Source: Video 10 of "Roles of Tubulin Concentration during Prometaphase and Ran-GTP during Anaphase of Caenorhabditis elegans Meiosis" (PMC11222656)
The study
The authors film C. elegans oocytes and early embryos, mostly in anaesthetised whole worms on a spinning disk confocal, and ask how spindles assemble near chromosomes, including how soluble proteins the size of a tubulin dimer are distributed between the nuclear or spindle region and the cytoplasm.

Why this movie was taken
Most of the paper concerns female meiosis; this movie looks at the mitotic divisions of an embryo, from pronuclear meeting through the four-cell stage. No drug or depletion is mentioned. GFP::GCN4-pLI (green) is a synthetic tetrameric GFP of about 128 kD, close to a tubulin dimer in size but not expected to bind tubulin-specific sites. HALO::ER (magenta) marks the endoplasmic reticulum. mCherry::histone (red) marks chromatin, and can also show non-chromosomal histone inside nuclei. Four panels: green top left, magenta top right, red bottom left, merge bottom right. There are 57 frames; no clock or scale bar is visible in the frames supplied, and the frame interval is not stated specifically for this movie.

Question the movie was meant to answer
How is the tetrameric GFP distributed between the nuclear or spindle region and the cytoplasm during early mitoses, and how does this compare with the arrangement of the ER over time?

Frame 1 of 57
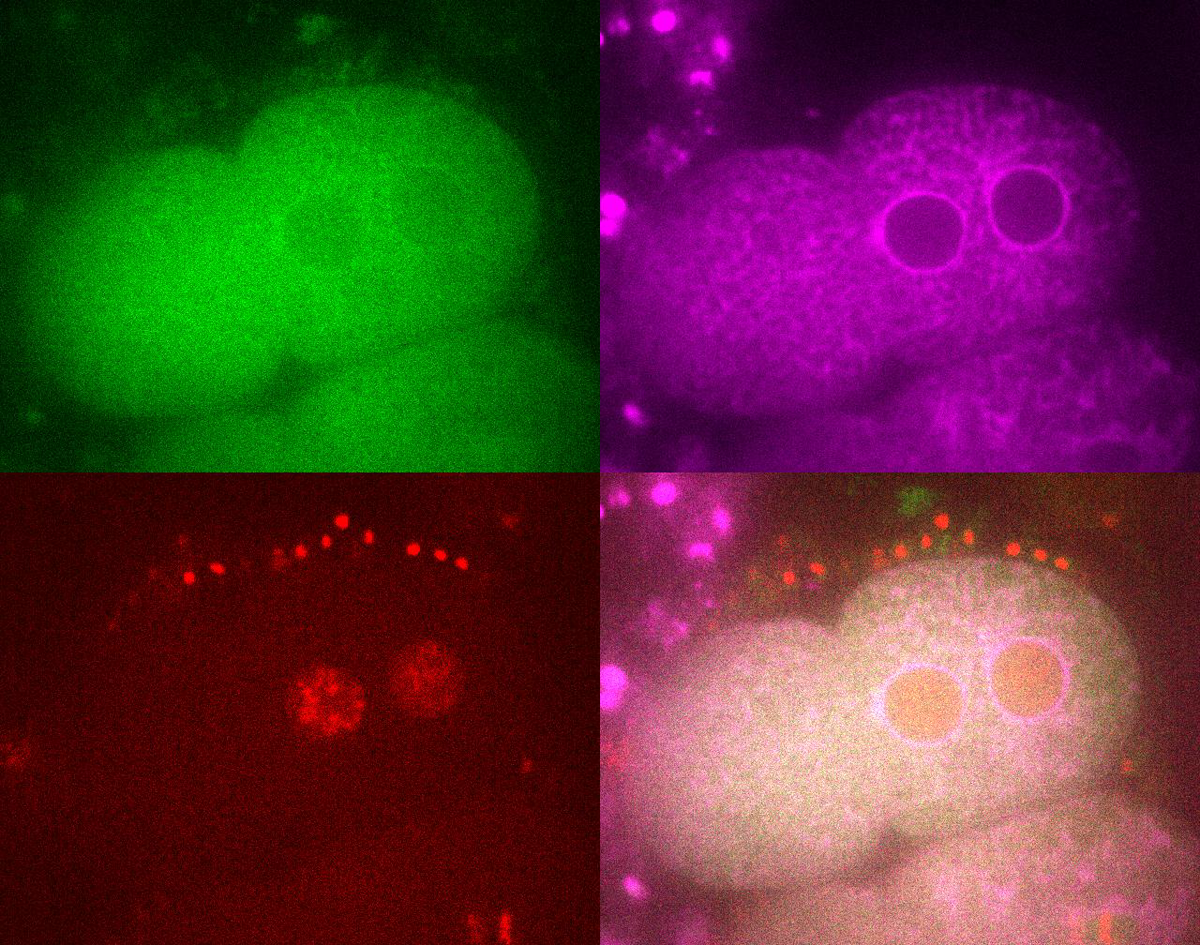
This is a one-cell *C. elegans* embryo, filmed among its neighbours and probably still in the uterus; the compact histone-positive dots along its edge are probably sperm nuclei. The egg and sperm genomes still occupy separate pronuclei, each bounded by a nuclear envelope continuous with the ER. Normally the pronuclei meet, move to the cell centre and rotate with their centrosomes. The envelope then becomes permeable and a mitotic spindle forms. The experiment asks whether a tubulin-dimer-sized protein with no expected tubulin-specific binding changes its distribution as that barrier opens, and whether ER membranes mark the boundary of the region.

The embryo is now approaching pronuclear meeting. HALO::ER outlines two intact, closely spaced pronuclei that have not yet touched, while a reticular ER network fills the cytoplasm. Histone is clumpy, most clearly in the pronucleus nearer the cell middle, consistent with prophase condensation. The mid-cell constriction is probably the pseudocleavage furrow, which would make the pronuclear half posterior and the more central pronucleus maternal. GFP::GCN4-pLI fills the cytoplasm but is dimmer in both pronuclei, as expected if 128 kD is too large to diffuse readily through nuclear pores. Out-of-focus cytoplasm probably makes this exclusion look weaker than it is.

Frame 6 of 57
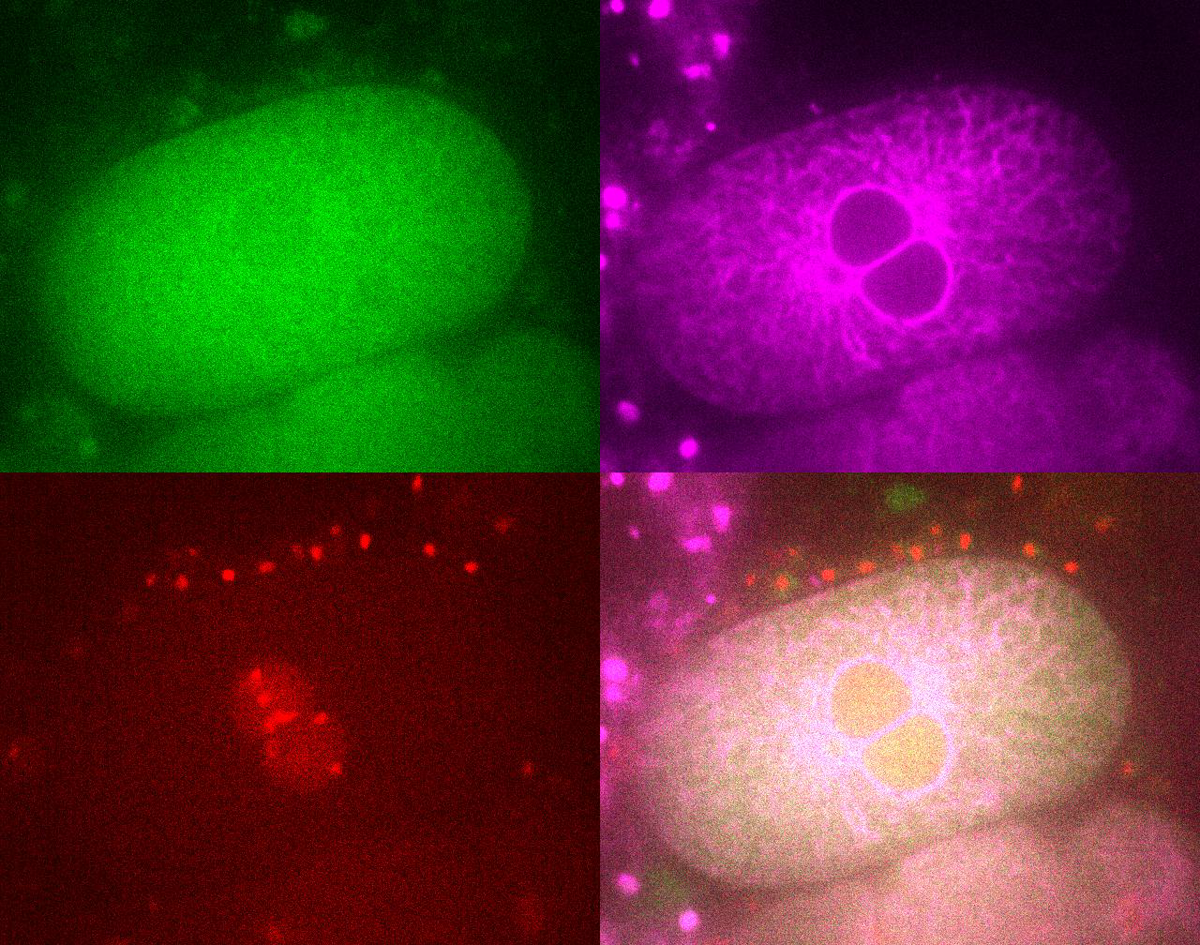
The embryo completes pronuclear meeting, centration and rotation, and its nuclear barrier then begins to weaken, unequally in the two pronuclei. The pronuclei touch and flatten against each other, then move together to mid-cell. As they turn, their interface swings from across the long axis to nearly along it. HALO::ER gathers at both ends of the interface and radiates outward, probably along astral microtubules from the two centrosomes; dynein pulling is known to drive this movement. The spindle is thus set up along the anterior-posterior axis. The mid-cell furrow relaxed without dividing the cell, supporting pseudocleavage.

GFP::GCN4-pLI stayed dimmer in both pronuclei through meeting and most of rotation. The presumed maternal pronucleus still excludes it by roughly 10%, while the presumed paternal one, which began nearer the cell end, has come close to the cytoplasmic level. The ER still rings both. Permeability is therefore probably rising first on the paternal side through changes in its nuclear pores while the membranes persist; in this zygote, pore disassembly is known to permeabilise the envelope before the membranes are removed (PMC10355831). Histone has condensed into fewer clumps, but most of the diffuse pool remains in both pronuclei, so neither barrier is yet fully open.

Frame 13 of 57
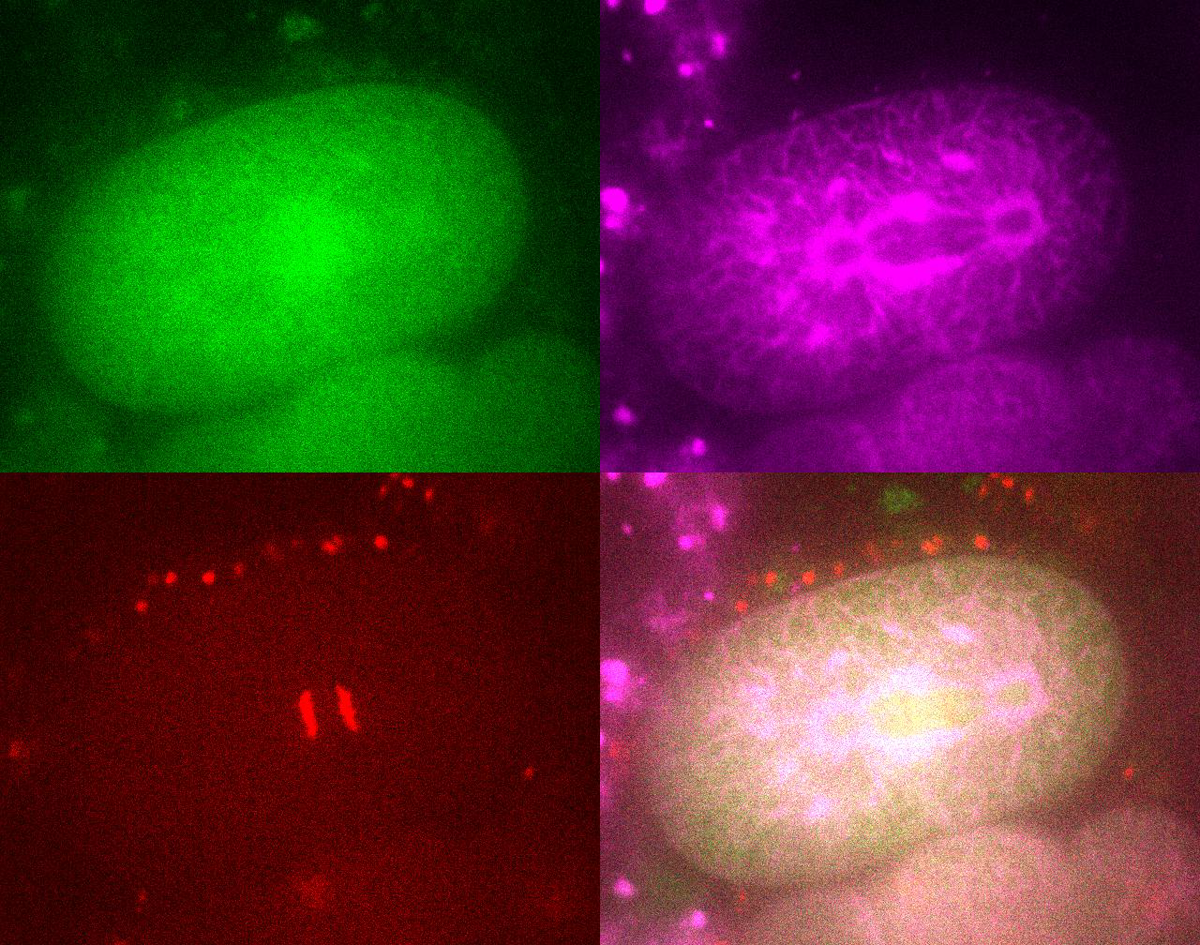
The embryo goes through prometaphase and metaphase and enters anaphase. The presumed paternal pronucleus opens first: at frame 7 its diffuse histone falls by about a third as GFP::GCN4-pLI edges above the cytoplasmic level, while the maternal one is only reaching equality. One frame later both have lost most diffuse histone and hold more GFP than the cytoplasm, still inside ER boundaries. Simple equilibration would give equal levels. Because this tetramer should not bind tubulin, its enrichment probably reflects more available volume where membranes exclude organelles and yolk, although weak binding is possible.

The chromosomes then gather into one plate before the ER between the pronuclei has fully cleared, and separate into two parallel sets. ER still flanks the spindle, thickens beside it and rings both poles, so membrane remodelling is incomplete at anaphase onset. GFP enrichment persists but spreads along the elongating spindle.

The spindle shifts off-centre, then one pole advances toward the nearer cell end while the other barely moves. Stronger posterior cortical pulling is known to do this, so that end is probably posterior.

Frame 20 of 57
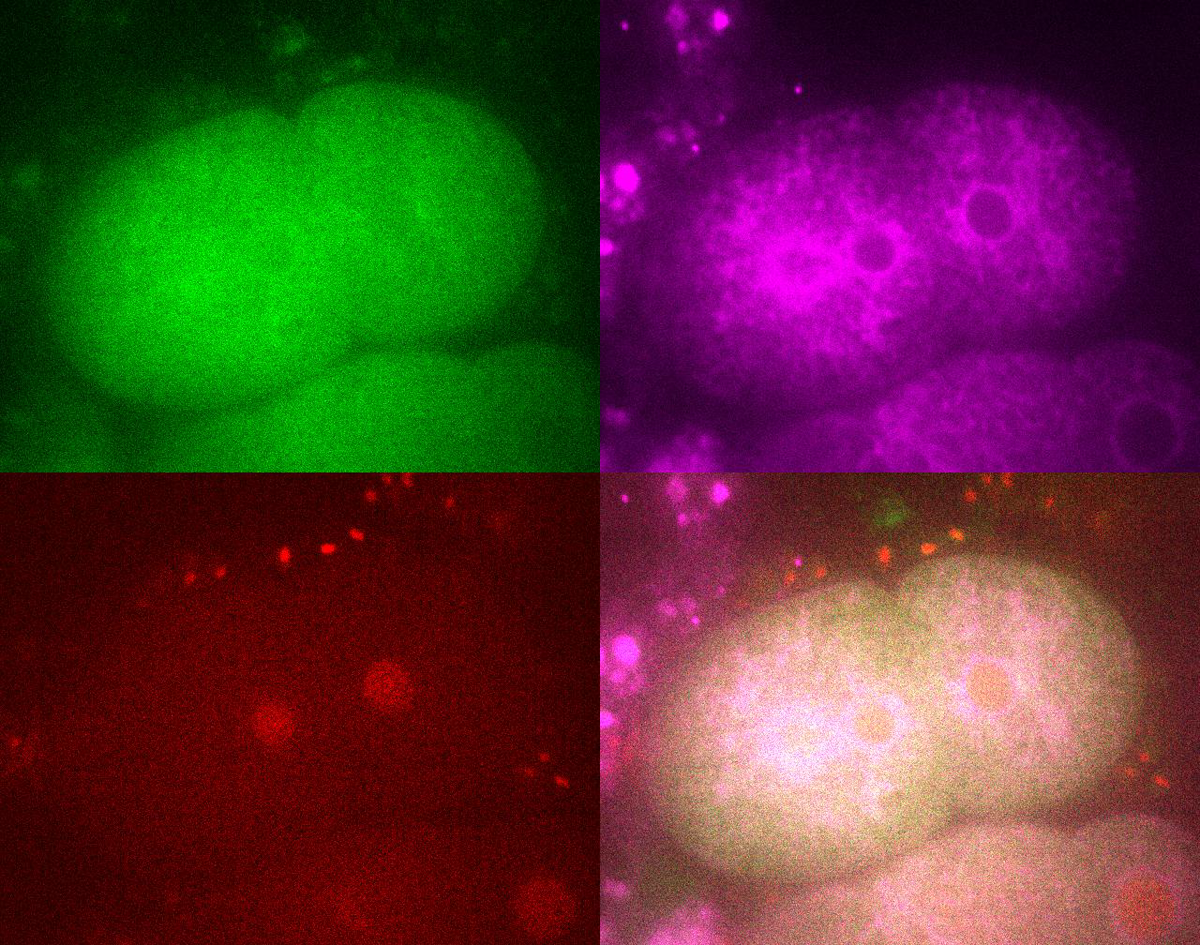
The embryo leaves anaphase, rebuilds two nuclei and begins cytokinesis. The chromosome sets move farther apart as ER closes into the space between them. HALO::ER then outlines a narrow pocket around each still-compact set, with dense ER between the pockets, so the envelopes reform close to chromatin and shut most cytoplasm out. The pockets swell into round nuclei while histone fades from dense bars to a diffuse glow, as chromatin decondenses and nuclear import probably resumes.

GFP::GCN4-pLI loses its enrichment unevenly. It leaves the chromatin first, as ER closes around each set, and a faint dip of roughly 5 to 9% soon marks both pockets and persists as they round up. Exclusion thus probably begins as the envelopes seal, though in nuclei this small it is close to background variation. A weak excess lingers between the sets for several frames, where ER is by then densest, before it fades. Visible ER clearance alone therefore does not set the GFP level; free volume between the packed sheets, or tetramer slow to disperse, could explain the remainder.

The furrow, known to be positioned by the spindle, cuts off-centre. The smaller cell lies at the presumed posterior, supporting its identity as P1 and the larger as AB, although complete closure is not visible.

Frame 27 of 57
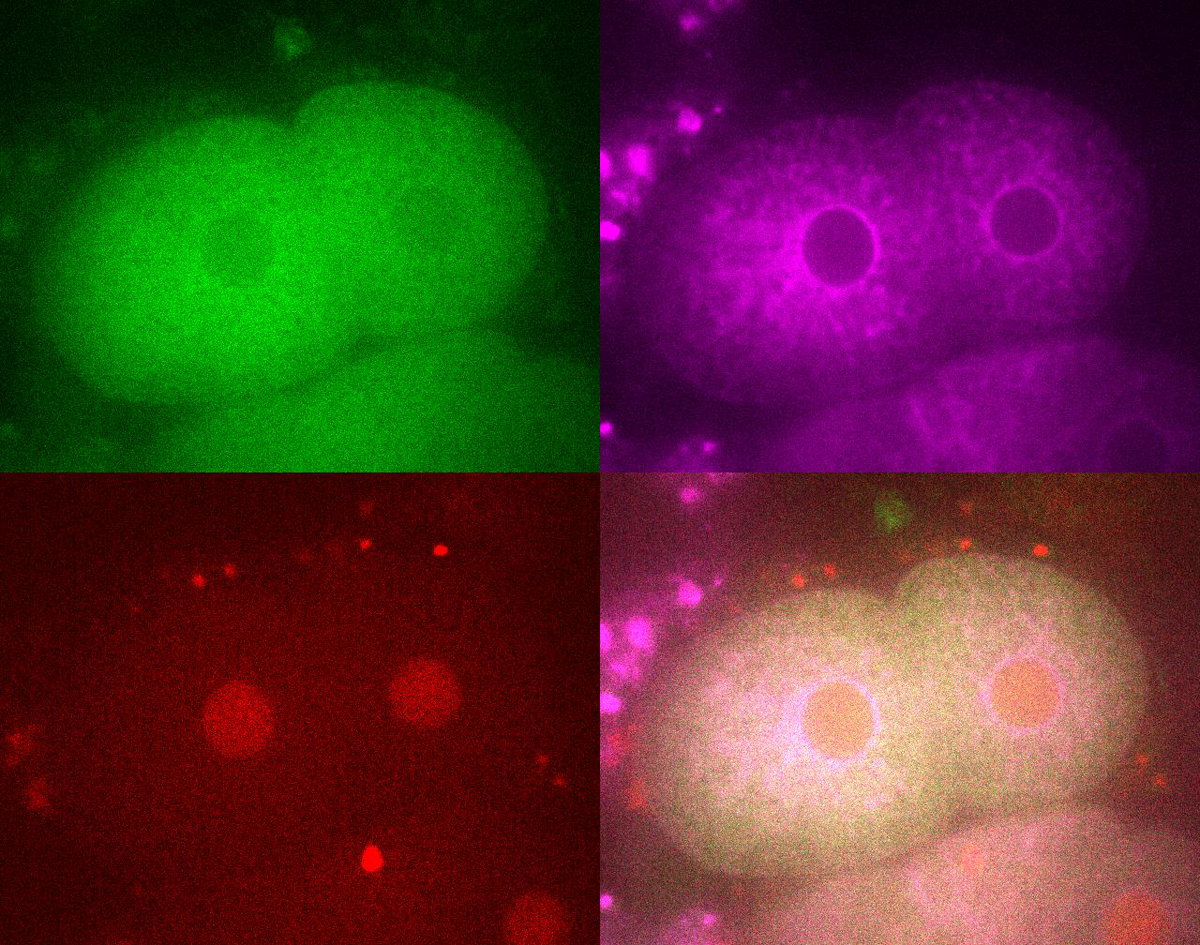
The embryo is now in two-cell interphase, with both daughter nuclei rebuilt as sealed compartments that grow by import. HALO::ER sharpens into a continuous rim around each nucleus, and the AB nucleus, at first the smaller, swells fastest and ends slightly larger than P1's, although a change in focal depth could add to this. Histone spreads evenly through the enlarging nuclei with no condensed chromosomes, fitting decondensed chromatin and continuing import, probably during S phase.

GFP::GCN4-pLI exclusion, doubtful earlier, becomes clear, first in AB and then in P1. The tetramer is probably too large for the rebuilt pores, so any trapped as the envelope closed is diluted as the nucleus expands. Larger nuclei also suffer less out-of-focus cytoplasmic blur.

The nuclei move apart toward their cell centres. AB's moves into a dense ER cluster, probably centred on the old spindle-pole aster, which then loosens, consistent with centrosome-linked centring and astral disassembly.

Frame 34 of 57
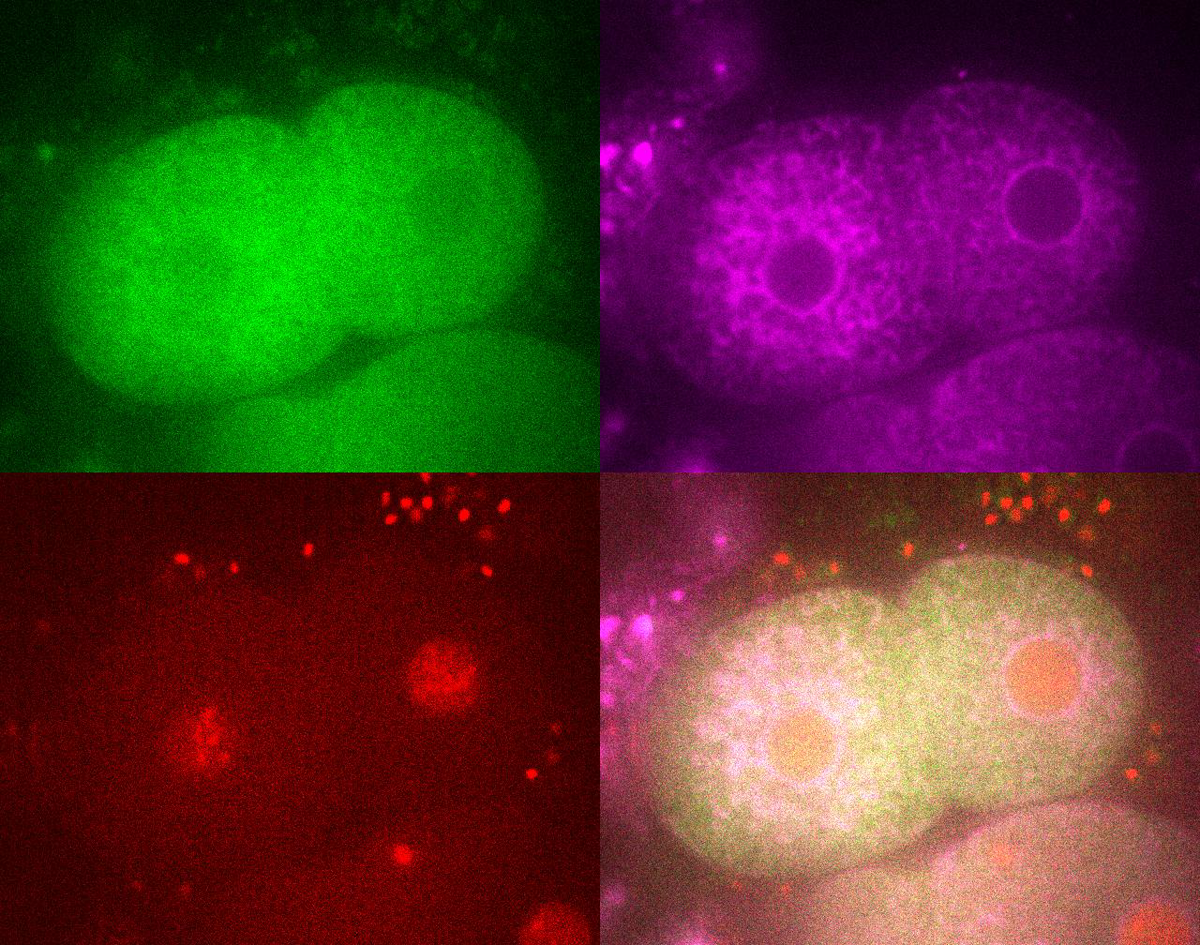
The two cells are now out of step: AB enters mitosis first while P1 is still behind, the asynchrony known from normal embryos, where P1 has the slower cycle. AB's even histone turns grainy, then gathers into distinct clumps, so its chromosomes are condensing. Its nuclear barrier nevertheless still holds: GFP::GCN4-pLI remains about 13% below the surrounding cytoplasm, close to the value in P1, and a HALO::ER rim still rings the nucleus. Condensation therefore starts before the envelope leaks, as in a normal prophase. AB's nuclear profile and its diffuse histone shrink together, which a focal plane slipping off the nuclear centre would also produce, so histone escape cannot be inferred.

AB's surrounding ER coarsens into thick, clustered membranes, as known for mitotic ER in these embryos, while P1's remains finer. The cytoplasmic ER is thus already remodelled while the nucleus is still closed. P1 serves as an internal comparison: its nucleus enlarges, moves away from AB, and still excludes GFP behind a sharp ER rim. Its histone is only now becoming granular, consistent with early prophase.

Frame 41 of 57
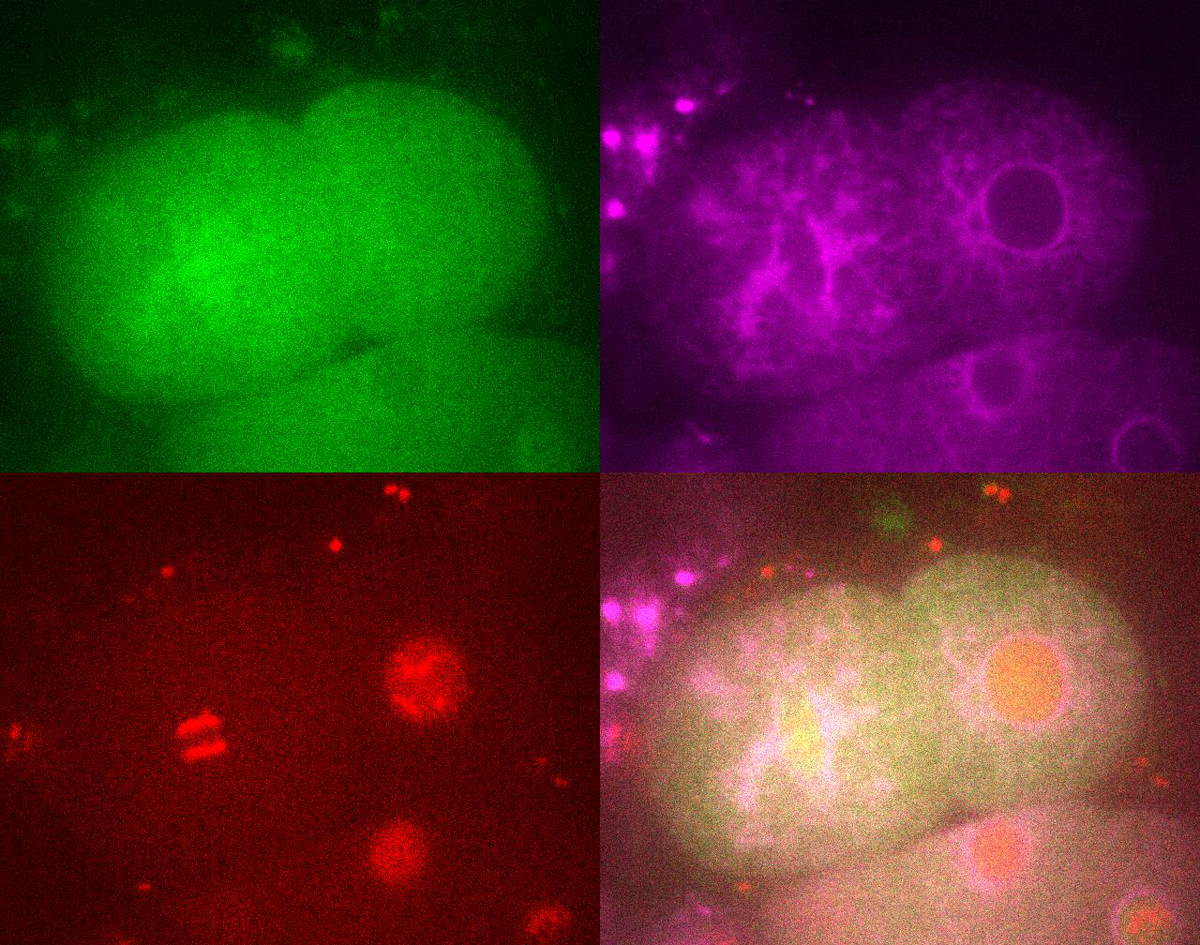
AB completes mitotic entry and reaches anaphase, repeating the first division's GFP sequence. GFP::GCN4-pLI exclusion weakens at frame 35 and reaches near equality at frame 36 while the diffuse histone pool is still inside. One frame later that pool falls to about half as GFP rises above the cytoplasm, reaching about 20% enrichment at metaphase. The tetramer therefore gets in slightly before histone gets out, perhaps because pores leak before import ends or because some histone is retained. HALO::ER still forms a nearly complete ring, so enrichment does not require the membranes to clear; leaky pores around an organelle-poor space probably suffice, although weak binding remains possible.

The ring then contracts around a chromosome plate. As the chromatin splits into two parallel sets, the ring opens toward the poles into thick ER walls flanking the spindle, and GFP enrichment becomes weaker and more elongated. The sets separate across the embryo's long axis, as expected for AB.

P1 lags in prophase: its histone clumps within a retained diffuse pool and an intact ER rim, and ER gathers beside its nucleus, perhaps at a centrosome. Its GFP exclusion fades gradually over these frames to near equality without any loss of diffuse histone, so its barrier is probably already loosening to the tetramer.

